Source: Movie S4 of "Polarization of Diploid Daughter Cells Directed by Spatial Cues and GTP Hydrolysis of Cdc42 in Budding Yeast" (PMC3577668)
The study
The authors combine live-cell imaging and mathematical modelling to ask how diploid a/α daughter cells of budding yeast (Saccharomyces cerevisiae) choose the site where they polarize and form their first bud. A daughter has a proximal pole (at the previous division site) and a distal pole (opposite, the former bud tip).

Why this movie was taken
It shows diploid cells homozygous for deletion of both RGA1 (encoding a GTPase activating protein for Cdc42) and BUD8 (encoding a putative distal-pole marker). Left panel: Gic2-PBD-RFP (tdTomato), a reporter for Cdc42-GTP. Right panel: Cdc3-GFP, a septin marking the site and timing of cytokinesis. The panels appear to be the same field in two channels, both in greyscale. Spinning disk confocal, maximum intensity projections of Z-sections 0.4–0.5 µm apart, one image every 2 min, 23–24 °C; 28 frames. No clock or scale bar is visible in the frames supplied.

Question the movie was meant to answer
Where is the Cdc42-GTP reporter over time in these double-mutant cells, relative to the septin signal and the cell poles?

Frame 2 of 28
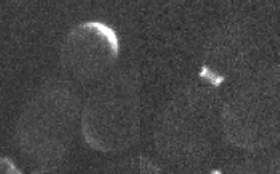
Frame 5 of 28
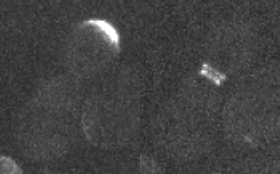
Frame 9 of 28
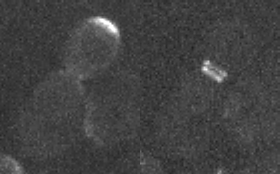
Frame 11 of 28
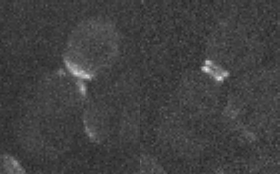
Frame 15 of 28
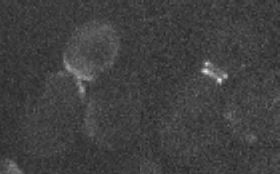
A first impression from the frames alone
Active Cdc42 jumps from the distal pole to the old division site within about one 2-min interval, with no travelling patch. Seen: the distal Gic2-PBD crescent is still strong though weakened in frame 9. In frame 10 it is a faint trace and a thick band has formed on the daughter side of the neck, which thins and sharpens by frame 11. No patch is seen along her flanks. Faint neck signal in frame 9, before the crescent is gone, hints that proximal activation starts while the distal domain still exists. Known: polarity factors are shared, so domains can compete, and Rga1 normally keeps the old site inactive. Inference: the switch could be competition won by an unprotected proximal site, or a global drop in activation followed by fresh choice. The order of loss and gain separates these and is not resolved at 2 min.

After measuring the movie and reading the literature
Active Cdc42 moves to neck at cytokinesis, stays
In one dividing yeast cell lacking Rga1 and Bud8, the marker for active Cdc42 disappears from the bud tip and appears at the division site within about four to six minutes and stays there, which is what the source paper already reports for all eight cells of this kind that it filmed.

As a yeast bud finishes dividing, active Cdc42 normally leaves its tip and gathers at the neck. The first reader saw this happen almost at once in a daughter lacking Rga1 and Bud8, and asked whether the neck wins a competition or the tip simply switches off.

The cause cannot be tested here: it needs faster, unclipped imaging and a marker for the activator. What is seen is solid for this one cell. Between frames 9 and 10 the tip falls from 136 to 41 while the neck side rises from 29 to 70, with no peak on the flanks; a second measurement agrees. Bleed-through, drift and rescaling are excluded. The tip is saturated through frame 9, so its decline began earlier than it looks, and the whole change takes about 4-6 min.

The faint neck signal in frame 9 is weaker evidence than it first appeared. It is above its own earlier level (26 against 5-13), but the flanks rise in the same frame, leaving a neck-specific excess of only 5, about the spread between flank positions. The site is also the current division site: the septin ring is double from about frame 4, some 12 min earlier.

Two of the four other movies repeat the move clearly. An rga1 cell (S2) switches as sharply, with both poles lit one frame before. A bud8 cell (S5) switches weakly, and there the tip fades before the neck is clear. In wild type (S1) the tip collapses but the neck barely exceeds a general cortical rise, and the tip then recovers. Another rga1 cell (S3) never switches.

The best reading, at about 65%, is the usual cytokinesis relocation, with absence of Rga1 letting the neck signal stay. It rests mainly on the paper's counts: relocation in 15 of 15 wild-type, 7 of 7 bud8 and 8 of 8 double-mutant movies. Against it, about 11 of 19 rga1 movies do not relocate, which suits a contest between poles. Competition as trigger therefore keeps about 25%. Signal beside the neck on the mother's side does not decide it once the ring is masked.

The paper reports the event directly: the text gives 8 of 8, Fig. 5 shows this very cell around these frames, and Fig. 4 marks both sites active together in rga1. Its model assumes competing poles. Neck enrichment and Rga1's role are known elsewhere. All that is left is a timed trace of a reported event, so interest is low.

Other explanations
1) Competition between tip and unprotected neck as the main trigger: about 25%. For: both poles lit together in S2 f3 and, modestly, in S4 f9; absence of relocation in about 11/19 rga1 movies fits a contest with variable outcome; the paper's model and PMC4728132 support competition in general. Against: relocation also occurs with Rga1 present (paper 15/15 and 7/7); in S5 the tip is already falling (22.3, 16.7, 9.0 in f7-9) before the neck is clearly above its flanks (f10), i.e. loss comes first there. Not tested: activator (Bem1/Cdc24) levels. 2) Global drop in activation, then a fresh choice: about 8% here. For: S5 order above; S1 f3-4 nearly unpolarised; general cortical rise in S4 f9. Against: in S4 f9 the tip is still bright (174 clipped at the pole) when neck signal appears; interior signal does not rise in f10 (14.1 to 13.6). 3) Patch sliding along the cortex: about 1%; no flank peak, but a passage under 2 min would be missed. 4) Artefact: about 1%; see controls.

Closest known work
Nearest: PMC3577668 (source, opened): same cell, same event, n=8; only a timed intensity trace is left as new. PMC3582507 (opened by passages): Cdc42 recruited to the neck at cytokinesis; Gic2-PBD-RFP accumulates at the neck after ring contraction in gps1, with rga1 also shown; haploids, no bud8 and no tip-loss timing in the passages read. PMC7328677 (opened by passages): review, Rga1 blocks repolarization within the division site in haploids and diploids. PMC3730058 (opened by passages): erratic flashes of Gic2-PBD around the neck even before cytokinesis, mother cells. PMC4728132 (opened by passages): clusters compete for a shared pool during polarization, not tip against neck. PMC7409549 (opened by passages): Bem1 held at tip by Boi1/2 and at the neck through Nba1 and Fir1. The original Rga1 paper (source ref. 34) was not found or read.

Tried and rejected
Bleed-through, drift or splice (ring centroid moves about 1 px or less per frame f8-f11), rescaling at the switch: rejected. Whole-cell thresholding merged cells. Withdrawn on rechecking: the claim that the f9 neck signal is twice control without qualification, the claim that wild type clearly makes the same first move in these pixels, and the mother-side rise as evidence for a shared timer. Ring-mask RFP in S5 does not rise (9-11); the signal there sits beside the ring, as the paper says. Reporter conservation untestable: summed signal falls 96k to 77k f9-f10 with the earlier value clipped. Other-movie arcs were placed by eye and unregistered; late distal values in S1 and S3 fall because cells rotate and are not used. One analysis crashed and was rerun.

